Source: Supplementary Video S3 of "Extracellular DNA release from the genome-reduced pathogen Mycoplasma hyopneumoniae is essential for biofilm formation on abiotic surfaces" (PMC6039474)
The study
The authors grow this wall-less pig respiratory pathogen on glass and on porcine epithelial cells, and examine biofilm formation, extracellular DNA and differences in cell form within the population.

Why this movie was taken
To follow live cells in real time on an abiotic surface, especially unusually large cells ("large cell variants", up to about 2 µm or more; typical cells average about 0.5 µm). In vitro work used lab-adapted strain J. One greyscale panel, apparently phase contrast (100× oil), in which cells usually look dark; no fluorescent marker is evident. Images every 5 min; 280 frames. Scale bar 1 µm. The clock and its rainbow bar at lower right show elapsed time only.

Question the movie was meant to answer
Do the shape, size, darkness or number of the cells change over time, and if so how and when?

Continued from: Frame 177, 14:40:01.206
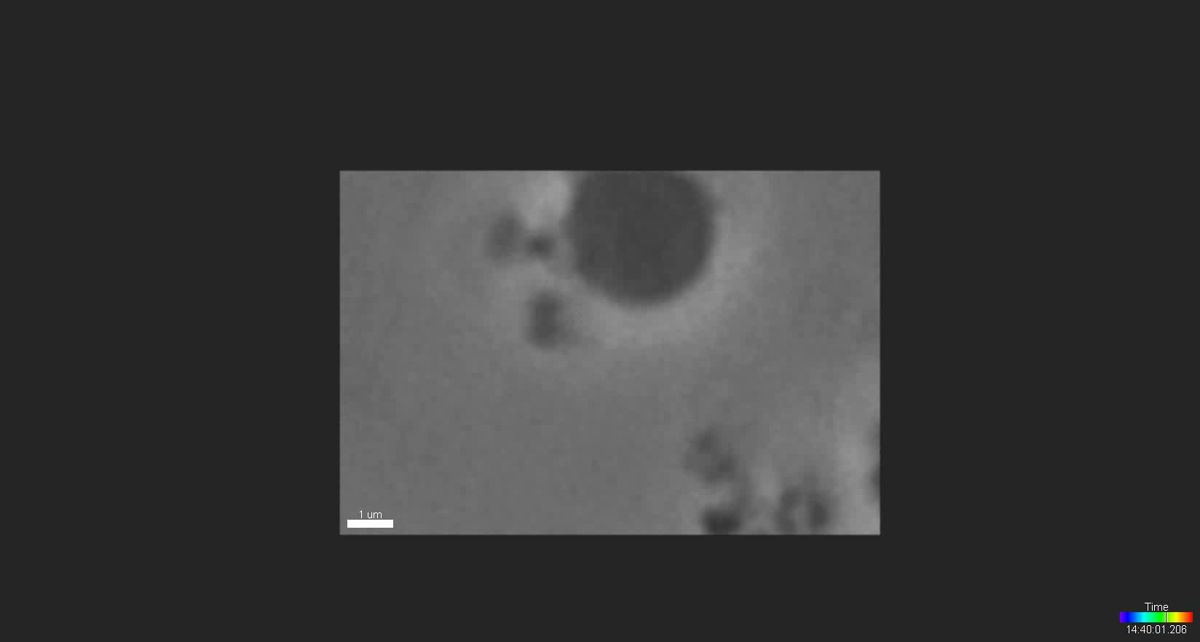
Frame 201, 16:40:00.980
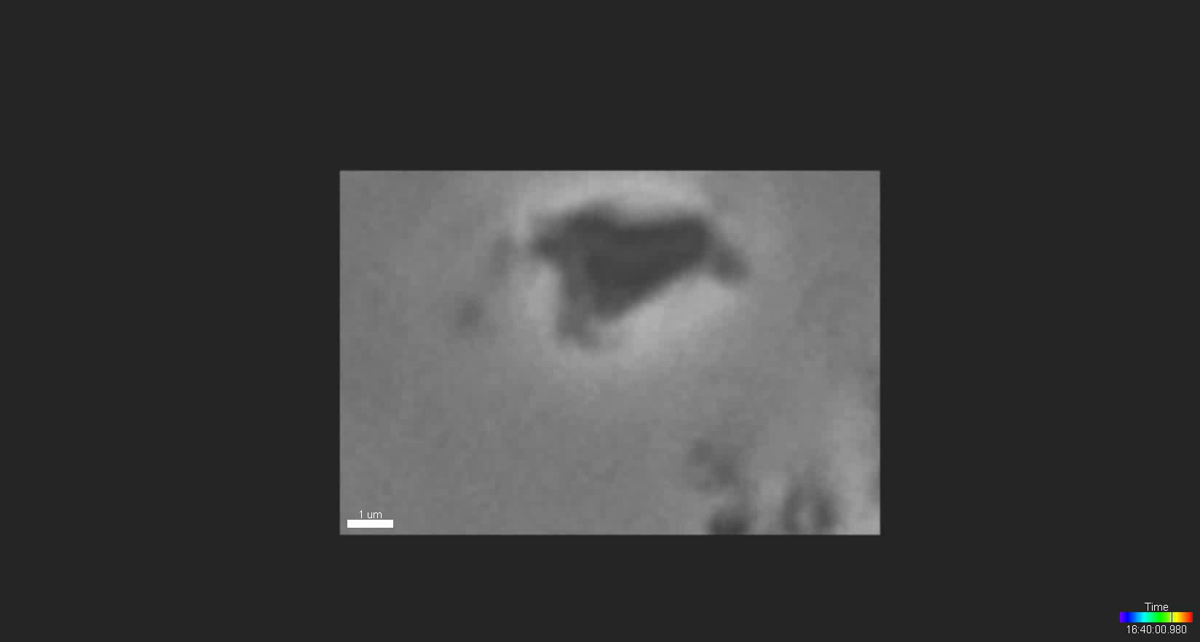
The large cell leaves its smooth disc state and becomes sharply cornered, probably because its soft membrane is pinned at several points while its volume or height changes. A point forms toward a small neighbour by 15:00, and by 15:20 several corners have appeared. The dense core narrows to about 2.3 µm by 15:40. From 15:45 to 15:55 the core is nearly round again and a small body stands just off one corner; by 16:00 the core broadens and pales to about 3.2 µm, with points on opposite sides, and the small body is joined to it again. It then darkens and becomes angular, and by 16:40 it is a concave-sided triangle with drawn-out arms, spanning about 4.6 µm including any attached small cells.

Narrow-and-dense alternating with broad-and-pale fits water loss and regain, or heaping and flattening, better than growth; focus may contribute. The persistent points revive my earlier idea that contact or tethers pull on the membrane. The body beside the corner could be a bead of drawn-out membrane or an adhering small cell, and the nearby pair now seems to lie at another corner.

The stalked aggregate swings through until 16:10, then leaves. The attached cells stay, without clear division, and the large cell remains dense, without evident lysis.

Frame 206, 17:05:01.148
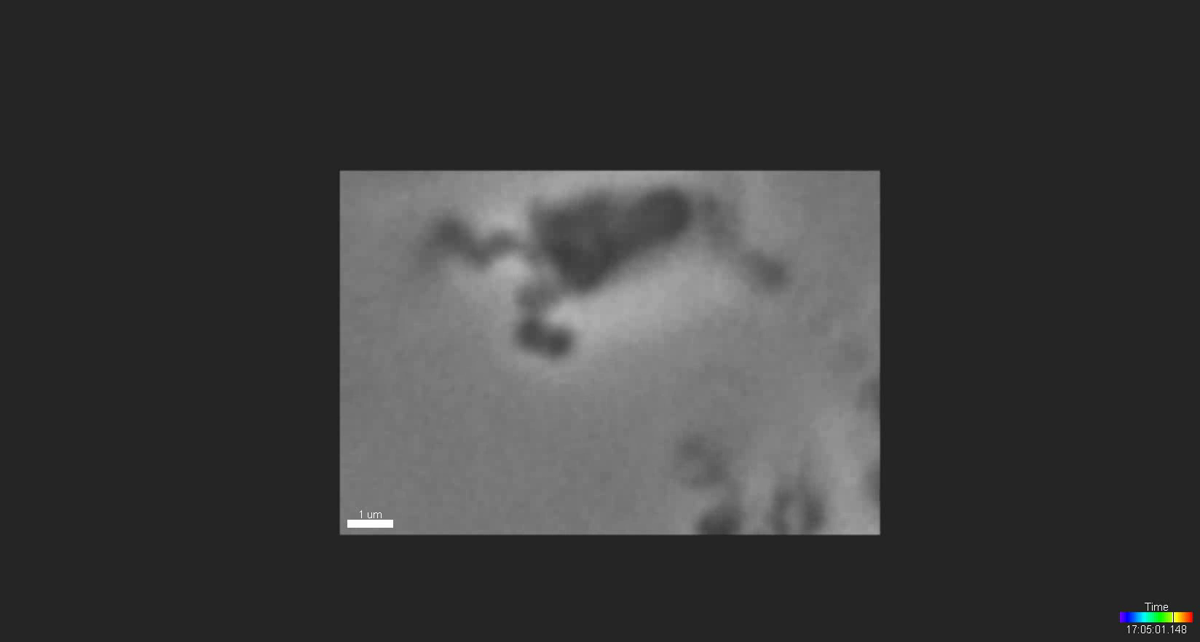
The large cell now looks like a compact core with beaded arms of small bodies, which supports my suggestion that adhering small cells formed some of its corners. The lower arm stands apart from the core by 16:45, and its tip resolves into two bodies of about 0.5 to 0.6 µm, the size of ordinary cells; this is probably the companion pair that has stayed alongside for hours. The opposite arm extends by 16:50, ending in a small body, and by 17:05 its link has thinned and faded. The remaining arm sharpens into a wavy chain about 2 µm long only in the last step, so it probably swung into focus rather than grew.

These could be linked ordinary cells, or membrane drawn out of the large cell and beading under tension, as wall-less membranes can. The lengthening opposite arm suits drawn-out membrane, but no bead is resolved leaving the core in these minutes. The core, about 3.5 µm long, develops a paler streak, then two blunt lobes. It has stayed angular since about 16:15, so easy recovery to a disc may have been lost, and it may be several cells. There is no evident lysis, and the attached cells hold their arrangement.

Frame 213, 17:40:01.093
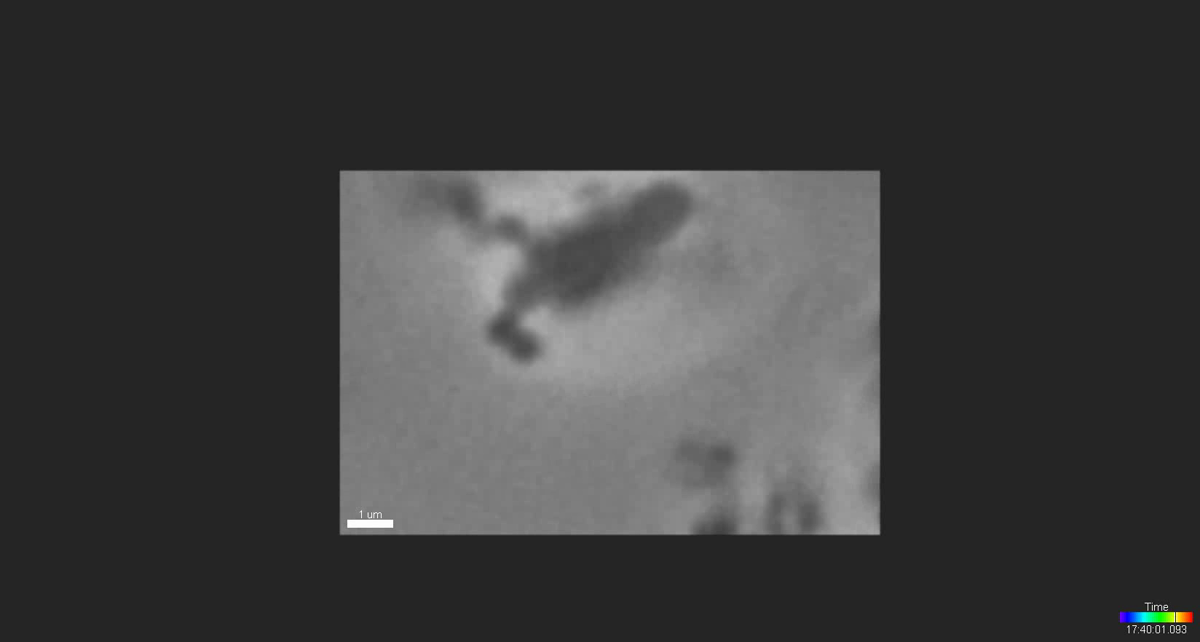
The large cell partly rounds up, then is drawn into a spindle, so its membrane remains deformable. The paler patch in the core at 17:10 is gone by 17:15, and by 17:20 the core is a dense rounded body about 2.5 µm wide with a 1.2 µm lobe or adjoining cell on one side. By 17:30 the notches between them have smoothed, and the whole then narrows to about 1.5 to 1.7 µm. Tension from the arms could stretch it, but tilting of a two-part body would look similar. Its partial rounding weakens my suggestion that easy recovery had been lost.

The arm whose link was fading at 17:05 is gone within 5 min, probably detached or swung out of focus. The wavy chain extends to more than 3 µm, then swings toward the field edge. Its beads and the paired cells stay connected, as expected of flexible links; nothing is seen budding from the core. The surface-attached cells hold position, and there is no evident lysis.

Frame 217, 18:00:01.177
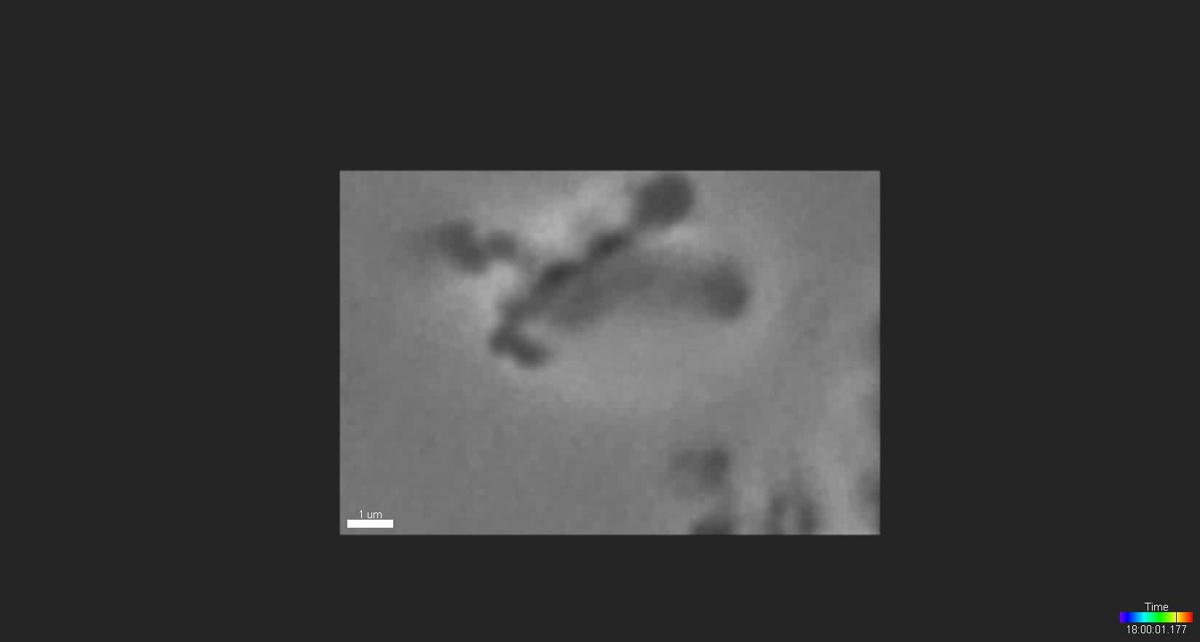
The large cell's single dense core fades from view and a branched, beaded structure shows in its place. The spindle is still dense at 17:45. By 17:50 a dense ridge runs along one side while the rest pales, and by 18:00 the ridge is a narrow beaded strand leading to a round body about 1.3 µm across. A paler band links it to a second round body, about 1.1 µm, which was only a smudge beside the core at 17:40.

The broad halo around the site stays almost as large as before, so a thick cell is probably still there, tilted or lifted out of focus behind the strand. Real opening remains possible: wall-less membrane drawn into tubes tends to bead, with cytoplasm collecting in rounded ends, so a stretched large cell could look like this. Linked cells separating would too, and the second body sharpens as if partly moving into focus. Leakage could explain the pale band, but the dense ends and persistent halo argue against wholesale lysis.

The paired cells and side chain stay linked, and the attached cells hold. A round body of about 1.7 µm appears only at 17:50, probably a drifting large cell.

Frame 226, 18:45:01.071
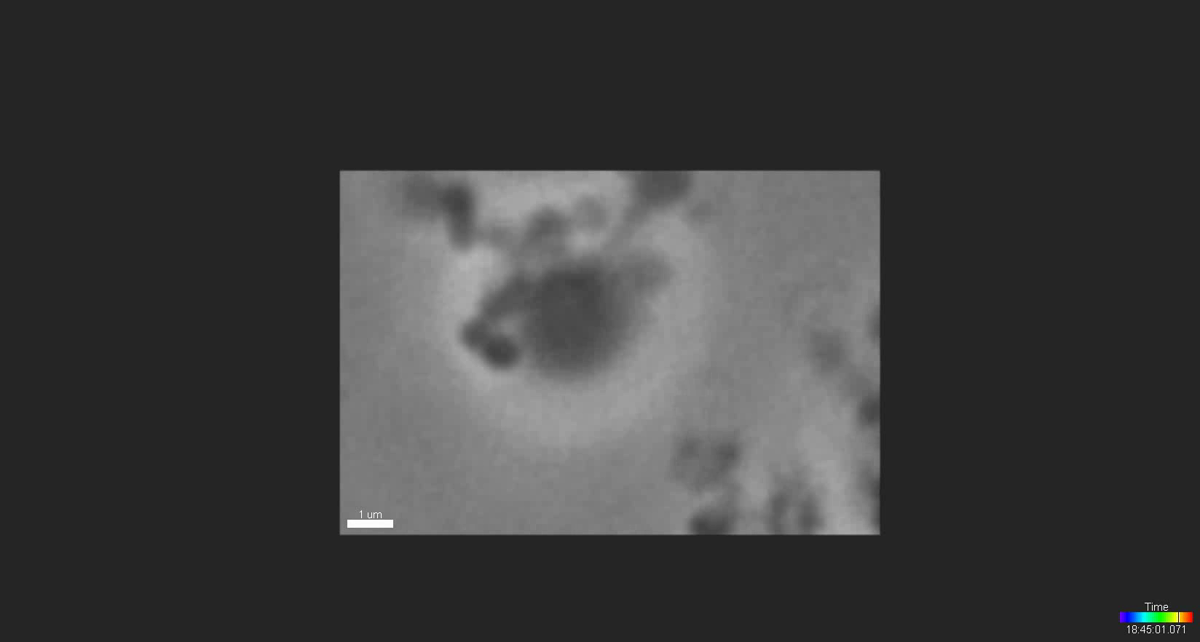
A compact large cell is back within the network of small bodies, so the large cell had not been used up in forming it. The pale band thins until about 18:20, a diffuse grey mass spreads there by 18:30, and by 18:45 it is a dense round body about 2.5 µm across, still soft-edged. As spheres, the two end bodies (1.3 and 1.1 µm) would hold under a quarter of its volume, and the larger remains at the field edge. Rebuilding it from them is therefore unlikely, although a flattened cell would need less material. A broad halo persisted around the site throughout, so this supports my reading that the cell had tilted or lifted out of focus at 18:00; a thinned cell re-rounding remains possible.

The paired cells and side chain stay linked. The beaded ridge is no longer distinct by 18:40, when two round bodies of about 0.7 µm lie beside the core; these could be beads relaxing or cells turning into view. The attached cells hold, while more bodies appear near the opposite field edge, probably arrivals. No lysis is evident.

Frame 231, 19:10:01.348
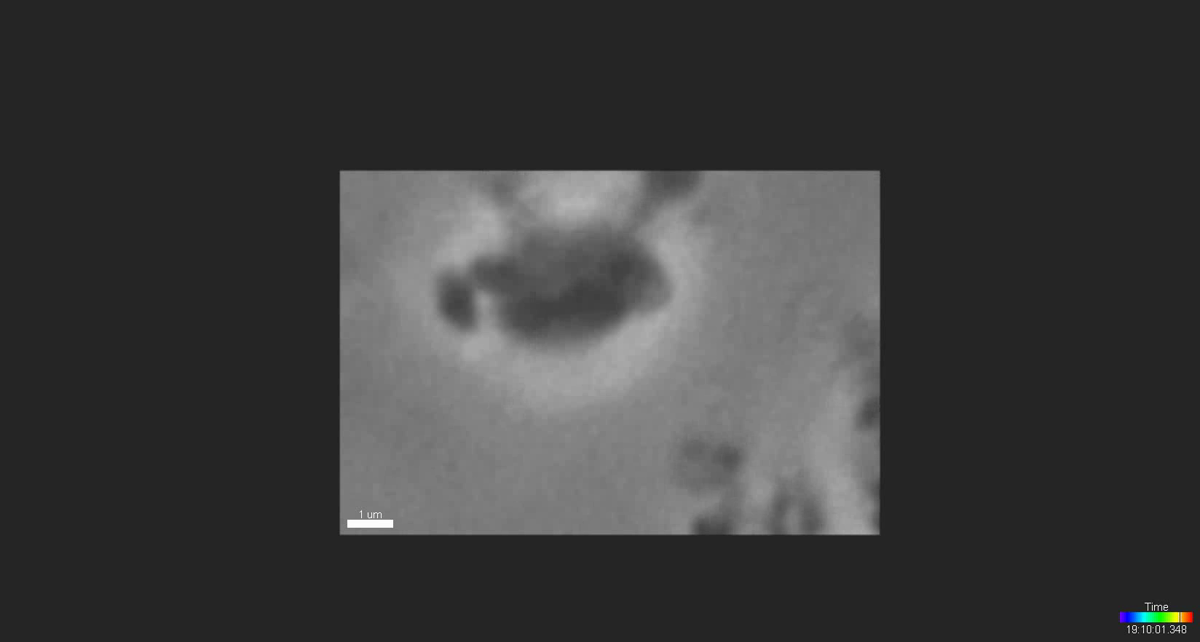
The large cell goes from a round body to an elongated, uneven one over 25 minutes, so its latest rounding was again temporary. The faint lobe on its side darkens by 18:55 and becomes a shoulder continuous with the core. The whole stretches from about 2.5 µm to nearly 4 µm long by 19:10, with a dense curved band beside a paler, mottled area. Cytoplasm redistributing within a soft, stretched membrane could produce this, but so could a second body tilting into focus and overlapping the first. A grey body next to the core at 19:00 is no longer separate by 19:05, and may now contribute to the paler side. Fusion is possible, but no membrane joining is resolved, so the added length is not evidence of growth.

The paired cells swing away from the core by 19:00 yet remain on their arm, consistent with flexible links. The attached cells hold without clear division. Some bodies I called probable arrivals come and go, so they are not firmly attached. The dense band argues against wholesale lysis.

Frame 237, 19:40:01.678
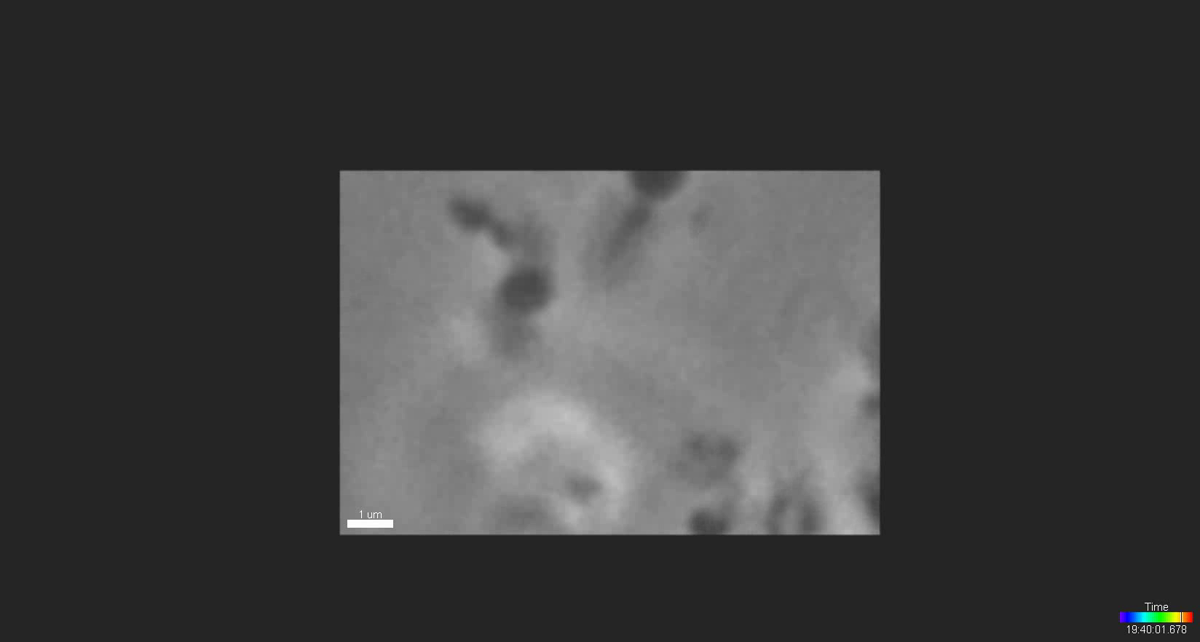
The large cell most likely ruptures: after deforming for hours it thins at its centre and then vanishes within a single 5 min step. Between 19:10 and 19:35 its outline changes from about 3.8 by 2.4 µm to 3.3 by 3.1 µm, while the middle pales inside a dense, uneven rim. Flattening of the soft cell with cytoplasm pushed to its margin would fit; so would smaller cells around a thinner centre. The pale side lobe becomes distinct and fades.

At 19:40 only a beaded arm with a round body about 1.1 µm across, lying where the cell's rim had been, and a blurred strand to the edge body remain. Unlike at 18:20, the broad halo has left the site too, so this is not a simple focus change. A bright ring about 3.6 µm wide lies roughly 4 µm away, but similar bright, speckled rings crossed the field at 14:50 and 19:20 while the cell was in place, so it is more likely passing material than the cell itself. Sudden detachment of an intact cell cannot be excluded between frames, yet its tethered companions stayed behind. In Pseudomonas, explosive lysis frees DNA and membrane fragments that feed the biofilm [PMC4834629]; there it depends on breakdown of peptidoglycan, which this species lacks, so the trigger here would have to differ.

The attached cells hold, showing the field did not shift and without visible division.

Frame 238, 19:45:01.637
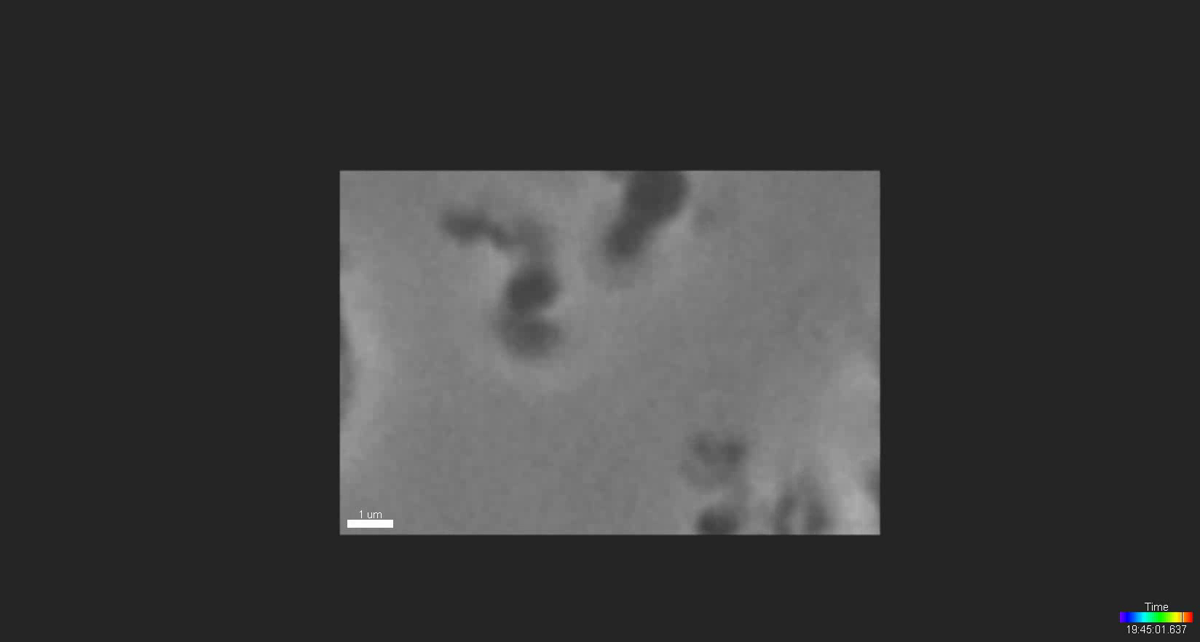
The large cell has not returned 5 min after vanishing, which fits rupture better than a brief excursion out of focus. A second dense body now adjoins the 1.1 µm round body left on the beaded arm. Only a grey smudge lay there at 19:40; now it is a body about 1.4 by 1.1 µm, separated by a notch. That is too fast for growth, so it probably turned or moved into focus, though membrane and trapped cytoplasm drawing together after a rupture would look similar. The two hold far less volume than a sphere over 3 µm wide, so if the cell burst, most of its contents must have dispersed.

The bright ring has gone, and a dense body with a bright margin shows at the field edge about 5 µm away. No link to the ring or to the large cell is visible, and comparable bodies have drifted through before, so it is probably unrelated, though a cell carried off intact is not ruled out.

The other edge body comes farther into view, with a blunt lobe replacing its blurred strand. Recoil of a tether that no longer has a cell to pull on would explain this; so would tilting. The attached cells hold.

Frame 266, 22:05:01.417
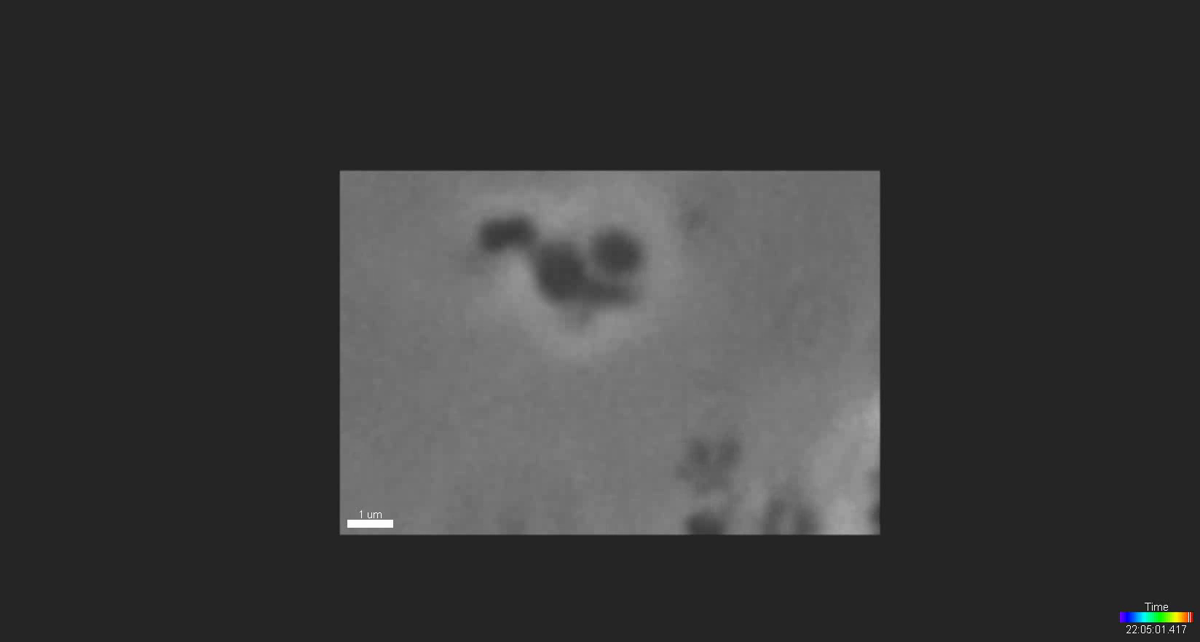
The small bodies left where the large cell had been stay linked but keep changing partners and shape, as a flexible chain of wall-less cells or beaded membrane would. The pale body beside the round core is a diffuse tail by 20:30. By 20:55 two dense bodies of about 0.7 to 0.8 µm lie there instead. Fragmentation would look like this, but so would overlapping cells turning into focus, and no constriction is resolved. The wavy arm repeatedly folds and extends, showing as a short two-lobed body with a faint tail at 21:40.

The other edge body comes fully into view, becomes a paler disc with a dense crescent by 20:30, then two-lobed, and is a dense round body of about 1.1 µm by 21:45. At 22:05 it touches the core. Rounding up of a soft cell or a change of focus would explain this.

No body near 3 µm has returned in over two hours, and no empty, pale-centred membrane of that size is left on the site. That supports abrupt rupture with dispersal rather than slow emptying into a ghost, though an unseen detachment would leave the same scene. The attached cells hold without clear division.

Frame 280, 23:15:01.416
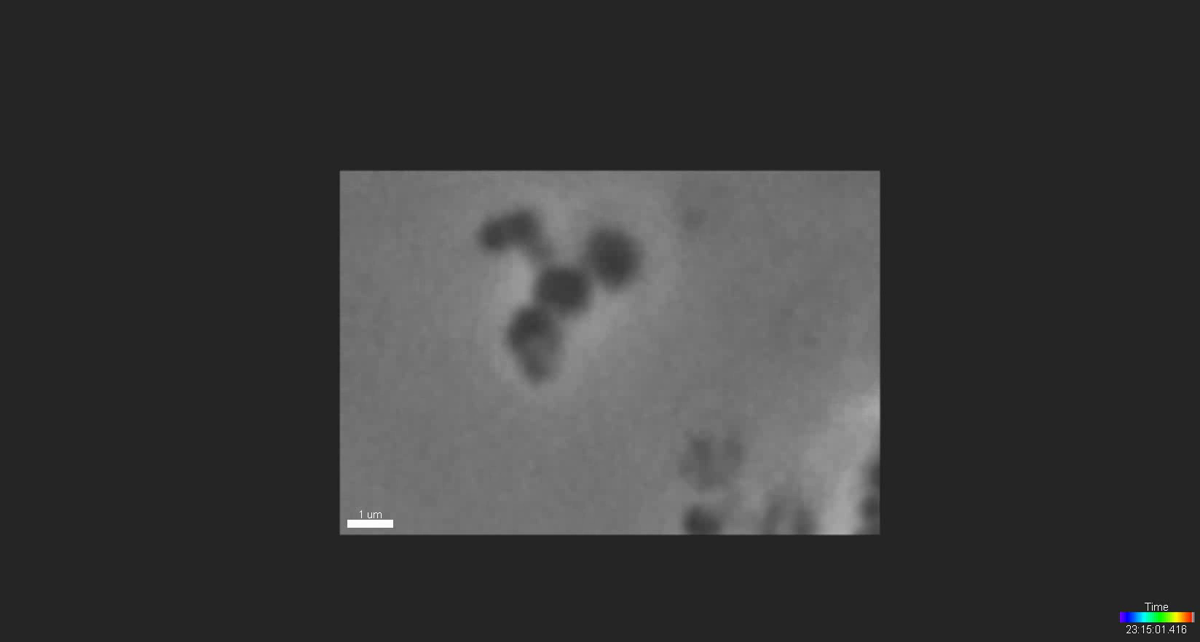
The remnant network stays linked and keeps refolding, and one arm goes from a beaded chain to a compact body. The chain swings from beside the core to hang free by 22:15, then at 22:50 shows two small prongs, each about 0.5 to 0.6 µm wide. By 23:05 they are replaced by one broad mass, and at 23:15 by an ovoid body about 1.1 by 1.8 µm with a dense rim and paler middle. Fusion of wall-less cells, or beaded membrane relaxing together, would produce this, but so would two cells folding over each other, and no joining is resolved.

The other round body, about 1.2 µm wide, parts from the core and touches it again at 23:15 without growing, so an unseen tether or surface attachment probably holds it. The paired bodies stay joined to the core by a thin neck.

The large cell is still absent three and a half hours after it vanished, as expected if it burst, and the small bodies around it have outlasted it. The attached cells hold, without clear division.

